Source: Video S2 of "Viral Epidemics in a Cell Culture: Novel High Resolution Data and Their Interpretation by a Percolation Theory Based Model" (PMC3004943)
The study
The authors infect confluent monolayers of mouse astrocytes (secondary cultures from newborn mouse brain) with a recombinant pseudorabies virus, Ba-DupGreen (BDG), follow the infection by microscopy, and compare it with a simulation model.

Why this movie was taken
It is one of three large-scale recordings made at different virus titers; this one is the "high" titer (2.5×10^5 PFU/ml, about 0.17 PFU per cell). Cells were exposed to virus for 1 h, then washed at least three times. The virus carries GFP under a CMV immediate-early promoter, so infected cells fluoresce; GFP is shown in grey, brighter meaning more signal. The picture is a 3×3 mosaic of adjoining fields of one culture, stitched by stage position, so the straight seams are tile borders. Images were taken every 10–20 min with a 10x or 20x objective. The printed clock, apparently hours:minutes, runs from 00:00 to 31:45; whether zero is the moment of infection is not stated. No scale bar.

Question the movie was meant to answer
Where and when does GFP appear in the monolayer, and how does its distribution change over time?

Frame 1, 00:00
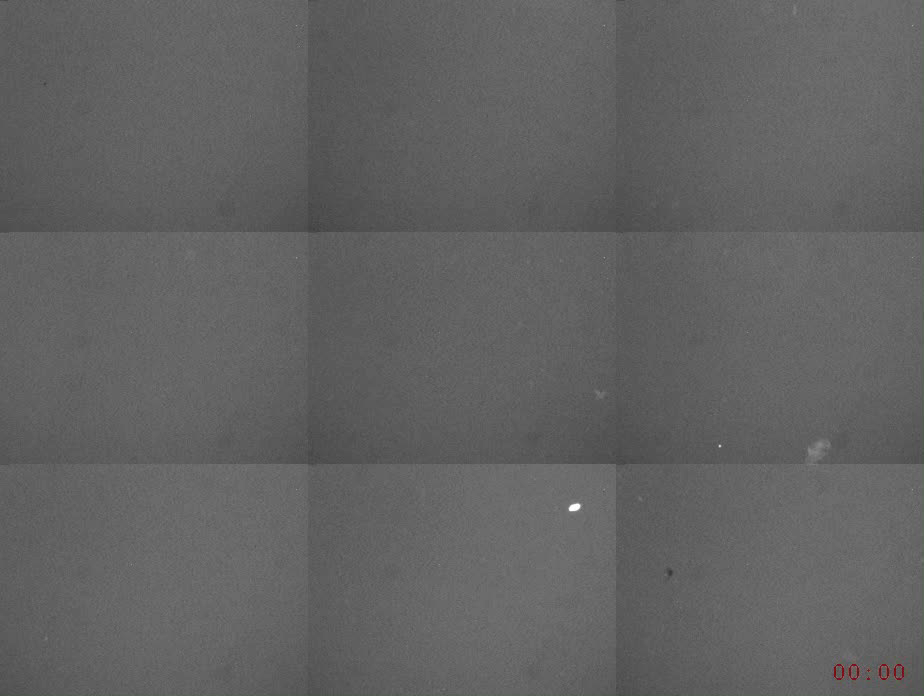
The culture is a confluent sheet of mouse astrocytes, flat glial cells in close contact, exposed for an hour to an alphaherpesvirus. From other work, pseudorabies virions bind surface receptors and fuse with the cell. The capsids then ride microtubules to the nucleus and release their DNA through a nuclear pore. Host RNA polymerase II can read the CMV immediate-early promoter soon afterwards, so GFP reports a viral genome that has arrived and is being expressed, not virus particles or finished progeny. Replication, assembly and release take several more hours, and only then can neighbours be infected.

At about 0.17 PFU per cell, random (Poisson) delivery predicts that roughly 16% of cells receive at least one infectious particle, leaving most as potential second-round hosts. The experiment asks whether GFP appears scattered, as expected for first-round infection, or grows outward from early positive cells, as expected for local spread, and whether some cells resist.

At 00:00 the monolayer shows no recognisable GFP-expressing population: the astrocytes are invisible against a nearly uniform background. One compact, intensely bright oval and a few faint patches stand out, probably debris or autofluorescent dead cells, though an early positive cell cannot be excluded. Any genomes already inside have not yet yielded detectable GFP.

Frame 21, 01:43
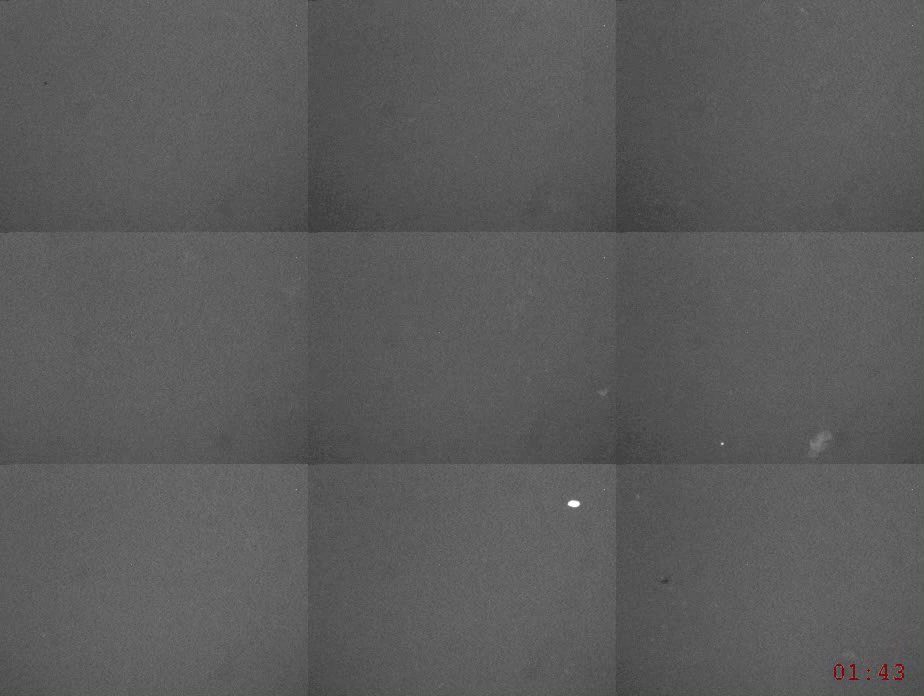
The infection is still almost silent: by 01:43 no astrocyte stands out plainly. At the base of the upper central field, one very faint patch now lies about 4 grey levels above its surroundings, where random spots rarely exceed 2.5. It may be the first cell to accumulate GFP, but one patch this weak needs later frames to confirm it. The near-silence does not mean the virus is idle. Probably, genomes in first-round cells are already in nuclei and being transcribed, but the message must still be exported and translated, and GFP must fold and oxidise its chromophore before it glows. In other systems these steps together take hours, so a detection lag is expected even from an immediate-early promoter.

The compact bright oval persists, slightly turned and displaced but with no obvious gain in brightness, although it is saturated. The larger faint patch is unchanged and the smaller one has gained only slightly. This favours debris or dead cells, with less certainty for the small patch. The slight overall dimming is probably fading background fluorescence or lamp drift, not a cellular response.

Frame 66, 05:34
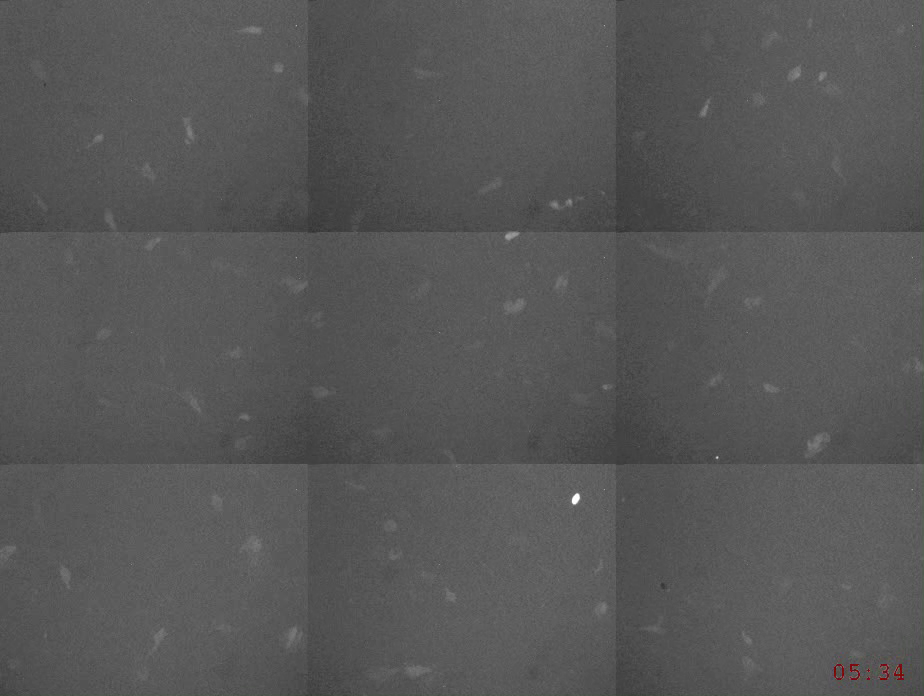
First-round infection is now becoming visible: scattered astrocytes have accumulated detectable GFP from viral genomes delivered during inoculation. The first faint cells can be made out by 02:04–02:25, and more join them until nearly sixty are positive across all nine fields by 05:34. Most brighten in place, as expected if each cell makes stable GFP faster than it loses it. The protein fills the cell bodies, revealing spindle-shaped and broader, polygonal cells.

Onset and brightness differ widely, probably because cells differ in when genomes reached the nucleus, how many arrived and how strongly the promoter is read. A faint cell may simply be late.

The positive cells lie no closer together than randomly placed points would, and no ring of new positives surrounds the earliest ones. This favours independent infection by the inoculum over spread. In porcine kidney cells, pseudorabies virions are already leaving at 4.5–5 h (PMC4256261), so release could be starting here, but newly infected neighbours would need hours more to show GFP. GFP-negative cells remain unseen, so the infected fraction cannot be measured here. The small faint patch brightened slightly until about 02:04, then levelled off while true positives kept rising, so debris remains more likely.

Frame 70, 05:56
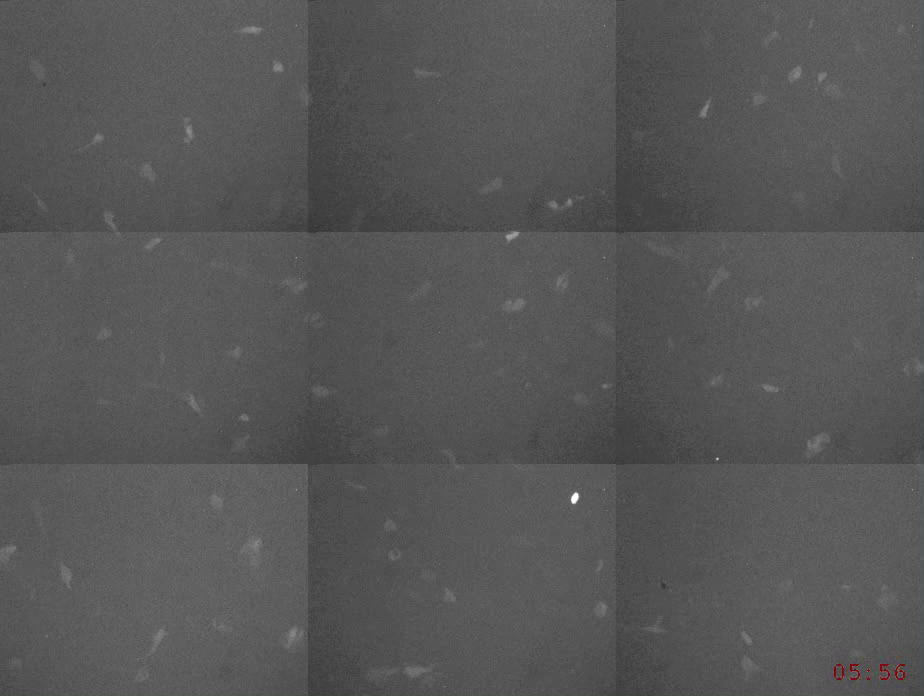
The infection stays in its first-round phase: over these 22 minutes nearly all of the same scattered astrocytes gain GFP, typically by about a fifth over local background, and no clear cluster of new positives forms beside any of them. So uniform a gain across separate cells is best explained by continuing synthesis from the viral genomes they already hold. A few faint cells are slightly easier to make out, but the background also shifts in some fields, so I would not count them as new infections.

The positive astrocytes hold their positions and most keep their flattened or spindle outlines, with only slight changes in shape, so there is no sign of widespread rounding or detachment. One small rounded cell shows a clearer ring of GFP around a darker centre. The centre could be a vacuole, or a nucleus holding less GFP than its surroundings; this resolution cannot separate them, and one such cell is not evidence of virus-induced damage.

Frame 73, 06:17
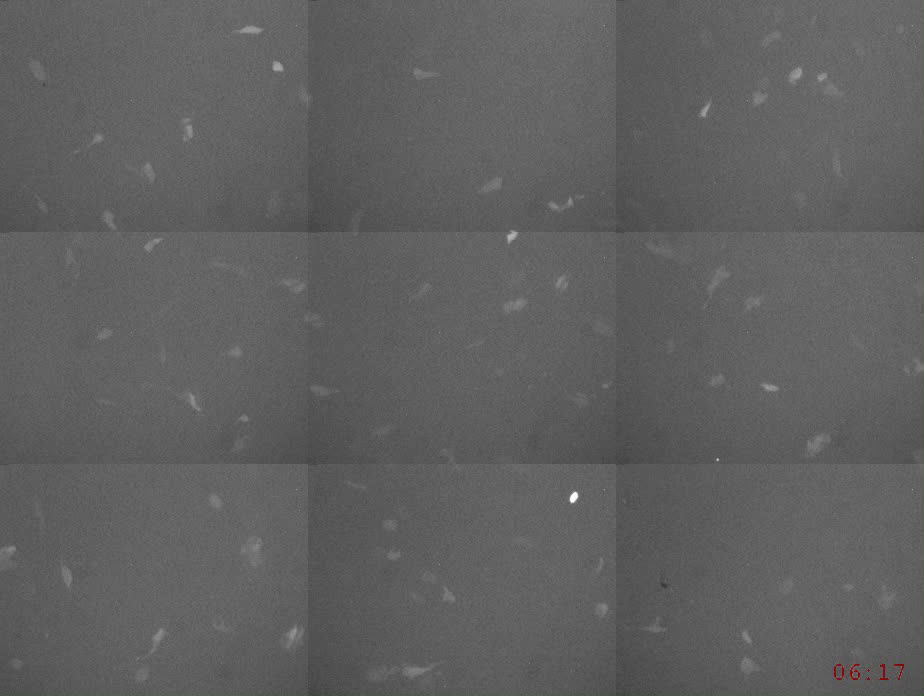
The infection remains in its first round: the same scattered astrocytes carry the GFP signal, and no new group of positives has formed around any of them. Most cells gain GFP again, by slightly under a fifth over local background, nearly the same absolute step as in the previous 22 minutes. First-round cells are therefore still producing GFP steadily, with no sign yet of saturation or shut-off.

The infected astrocytes are still attached and subtly changing shape. Several show thin processes more clearly, including a spindle-shaped cell whose fine extension is now visible. Cytosolic GFP may be filling processes that were already there, the cells may be extending them, or focus may have improved.

The small cell that showed a ring at 05:56 is now a compact patch without a clear dark centre. That transience weakens the suggestion of a stable vacuole; a brief shape change or a focus difference is more likely.

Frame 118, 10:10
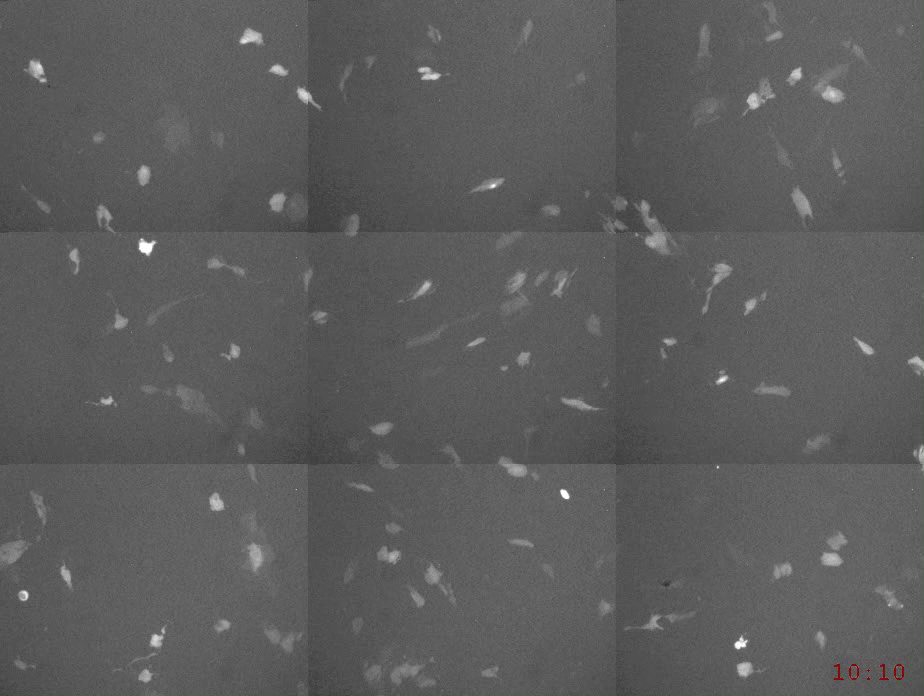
The infected astrocytes are moving into a later stage: most of those positive at 06:17 have built up more GFP, and dozens more have crossed the detection threshold. Scattered newcomers fit slow first-round expression. Others light up beside established positives, including a tight group of elongated cells that emerges from about 06:59 and brightens steadily. By now progeny could plausibly be reaching neighbours, but this pattern cannot separate that from late expression.

Some infected cells contract as they brighten. One wedge-shaped astrocyte becomes intensely bright and compact between 08:45 and 09:27, probably because cytopathic rounding concentrates GFP, on top of any new synthesis. A small sphere with a dark centre in the lower left field has another origin: it first shows as a wide, thin ring at 06:59, with no flattened positive before it, so it may be a floating cell settling into focus.

A few cells do the opposite: a compact positive gives way to a broad, dim patch in the same place, by 08:03 in one case and between 09:06 and 09:27 in another. In the later case the area grows by a third and peak brightness falls to a third, yet total GFP changes by less than a tenth, so the protein is redistributed rather than lost. Fusion with an unlabelled neighbour is a good guess: in cultured neurons this virus opens glycoprotein B-dependent fusion pores that pass large dextrans (PMC2763221). Flattening remains possible.

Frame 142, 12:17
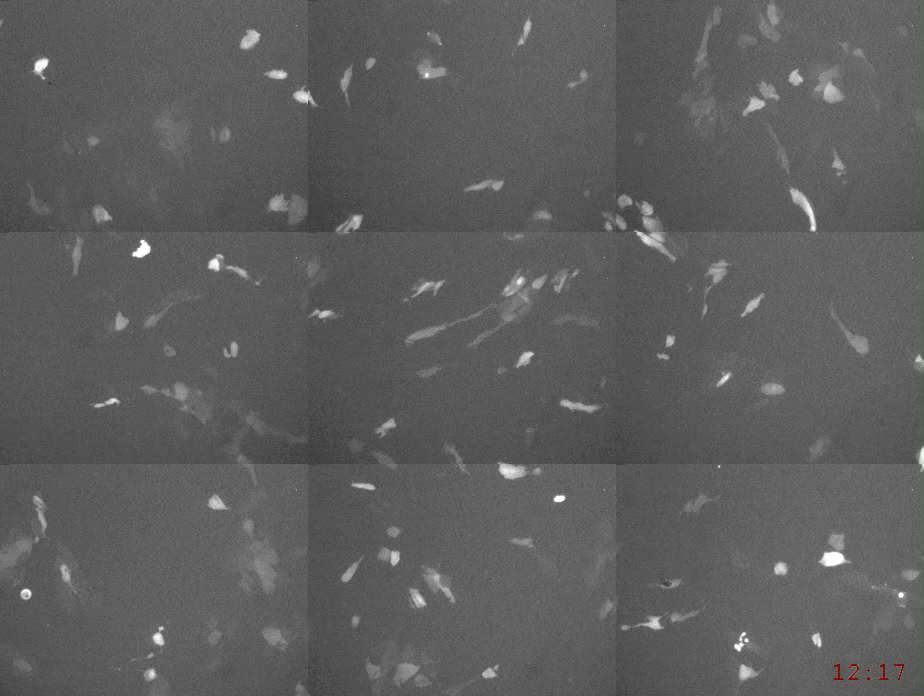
The infected astrocytes now diverge: many keep accumulating GFP, while some abruptly redistribute or lose it. A compact spindle cell, still bright at 11:35, is replaced by 11:56 with a longer, dimmer cell at the same place; its area doubles and its peak falls to a third, but its total GFP stays within about 5%. Another positive becomes a broad pale patch by 11:14. A constant total argues against both new synthesis and leakage, so existing protein has spread into a larger space. This fits fusion with a neighbour, since astrocyte gap junctions should not pass a protein this large, but relaxation of a contracted cell would also conserve GFP and remains possible.

Other cells appear to be dying. One positive narrows at 11:35 and is gone by 11:56, consistent with detachment or membrane rupture, and a very bright cell breaks into rounded, bleb-like pieces, as in apoptosis.

New faint positives brighten gradually, some beside the central group of elongated cells and others more isolated. The slow ones fit new expression, so local spread and late first-round onset remain mixed.

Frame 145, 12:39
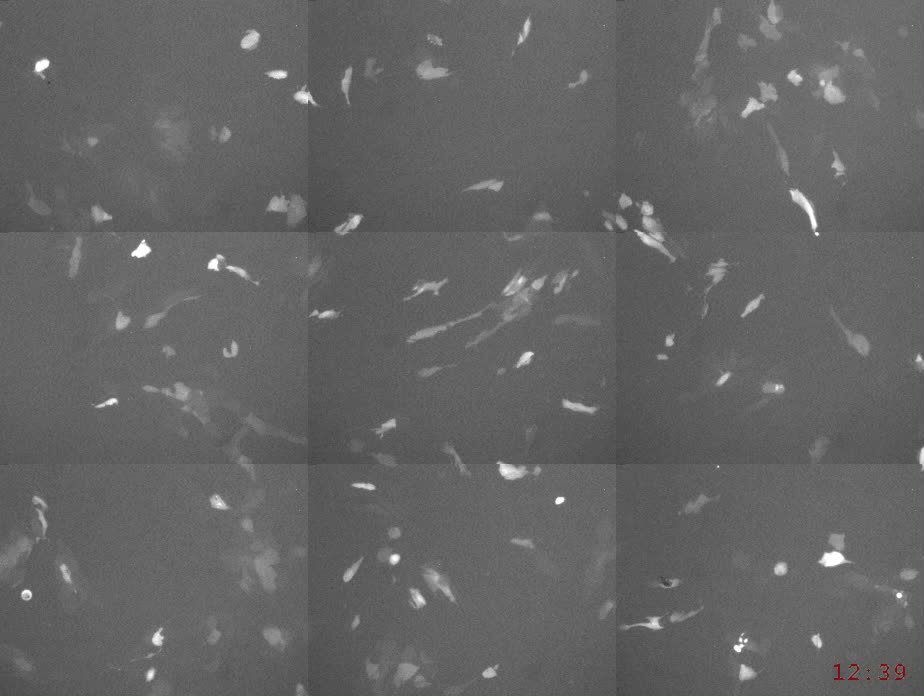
Individual infected astrocytes continue to change abruptly, while GFP distribution across the sheet barely moves. In the upper central field, a small compact positive at 12:17 gives way to a broader, dimmer, irregular patch at the same place. This repeats the earlier compact-to-broad transitions and fits GFP spilling into a fused neighbour, although rapid flattening is not excluded.

Other positives contract: an angular cell in the lower central field becomes a compact, bright, round body beside its paler neighbour. Rounding this fast probably reflects actomyosin contraction and lost adhesion, concentrating existing GFP more than adding new protein. One smooth oval cell in the middle right field now holds bright spots, which could be early blebbing or GFP packed into thicker regions. The cell already broken into bleb-like pieces stays in place.

No convincing new cluster of positives appears, and the slightly raised background makes faint candidates unreliable, so this step adds evidence for cell damage but not for spread.

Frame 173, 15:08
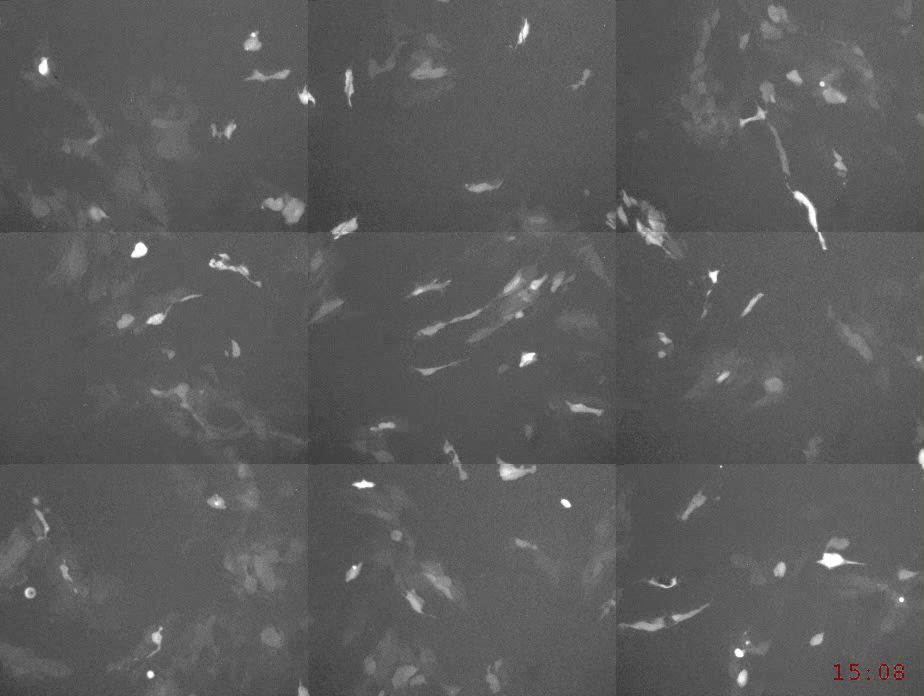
Infection now seems to be spreading locally: broad, pale GFP-positive areas widen around established positives, especially in the left fields and around a small spindle cell in the middle right field. They build up over an hour or more, which fits newly infected neighbours beginning expression as the first progeny reach them. Late first-round onset or GFP shared through fusion could add to them, but clustering beside positives makes second-round infection more likely than before.

Bright cells are meanwhile being lost. A compact cell in the middle left field is gone by 13:22, probably detached or ruptured, and a spindle cell at the left of the central field gives way to a dim, broad patch by 13:43, again suggesting fusion. A pale, irregular cell in the middle right field contracts into a small, intense body between 14:26 and 15:08, whereas a compact upper-left cell elongates, so shape change is not one-way. The bleb-like pieces also consolidate.

The spotted oval cell was smooth again by 13:22, weakening my suggestion of early blebbing.

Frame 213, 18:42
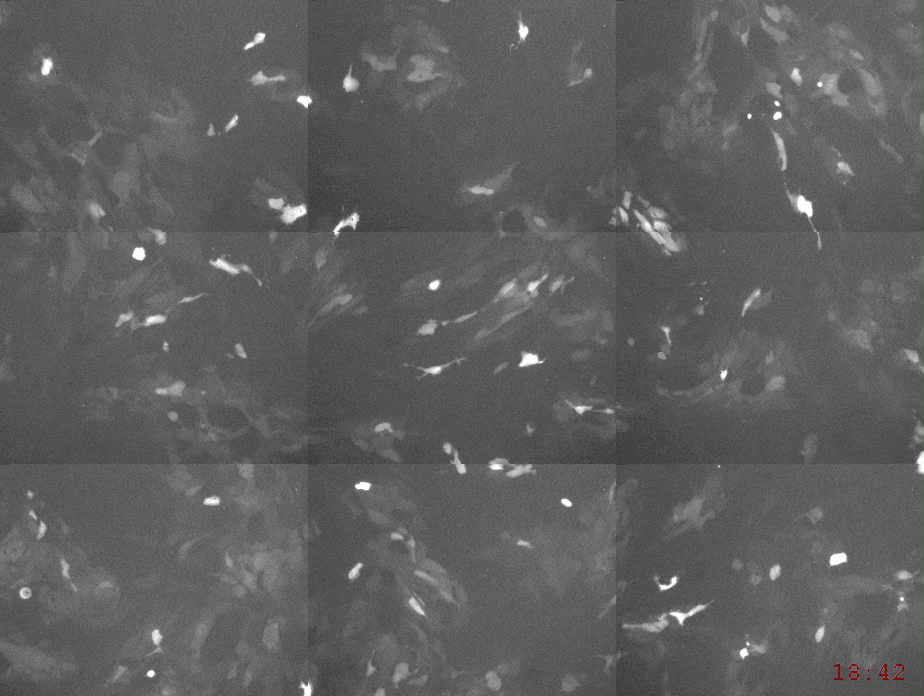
Second-round infection is now the dominant process: pale GFP-positive astrocytes multiply around established positives, and their patches widen and begin to merge in the left and lower fields and the upper right. A halo of new cells surrounds the pair in the upper central field, while nearby stretches stay dark. This gradual, clustered recruitment over hours strengthens the case for progeny passing to neighbours, by contact or short-range diffusion; late first-round expression or fusion alone would not easily produce it.

Older infected cells are meanwhile collapsing. A branched astrocyte in the upper right field draws in its arms by 16:55 and becomes separate round bodies by 17:59, consistent with apoptotic fragmentation. The elongated cell below it contracts into a teardrop, leaving thin strands probably still anchored to the substrate. In the middle right field, a compact cell rounds, shifts and vanishes between 17:59 and 18:42, suggesting detachment or rupture.

Dark ovals persist inside some positive patches; they could be resistant cells, cells not yet expressing GFP, or gaps.

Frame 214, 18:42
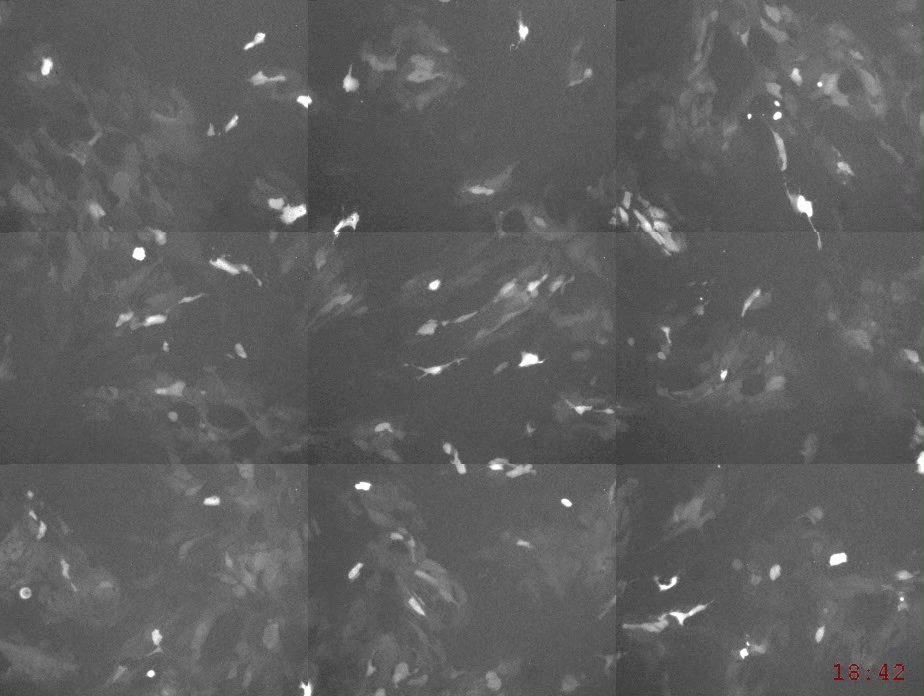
The infected astrocytes show no change here, and none should be expected: the clock still reads 18:42, and every cell keeps its shape, position and GFP level, so this appears to be the same time point repeated. The slight differences in background grain are no larger than image noise. The stillness therefore does not mean that viral expression, spread or cell collapse has paused.

The state of the culture is as described before. Compact, intensely GFP-positive cells, mostly older infections, sit within or beside broad patches of paler astrocytes that are probably second-round hosts at an earlier stage of expression. Some bright cells still have no visible pale neighbours, including the branched spindle cell in the central field. They may not have passed on infectious virus, or their neighbours may be infected but still below GFP detection; only later time points can separate these.

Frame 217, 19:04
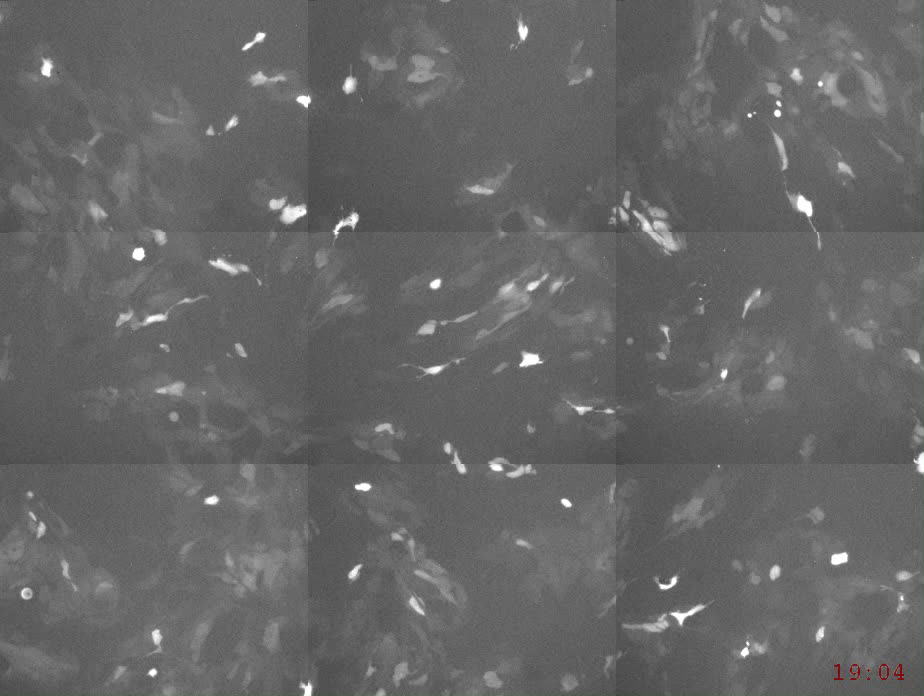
Second-round infection continues, but 22 minutes is short against the hours that recruitment takes, so the infected patches keep nearly the same extent. Pale astrocytes beside the elongated central group look no more numerous with any confidence, because the background has risen across that field and could account for a small gain in GFP. The branched spindle cell and the angular, intensely positive cell below that group still lack an obvious halo of positives, so their neighbours remain uninfected or below detection.

The changes in individual cells are also small. In the middle left field, a spindle astrocyte's fine process now shows as a more continuous GFP-filled strand, perhaps through cytosol redistribution or better focus. In the upper central field, the round-headed, tailed positive near the right side keeps its form beside a pale neighbour, so no GFP sharing between them is evident in this step. The round fragments of the collapsed upper right astrocyte persist, shifting only slightly, so its remains have not yet detached.

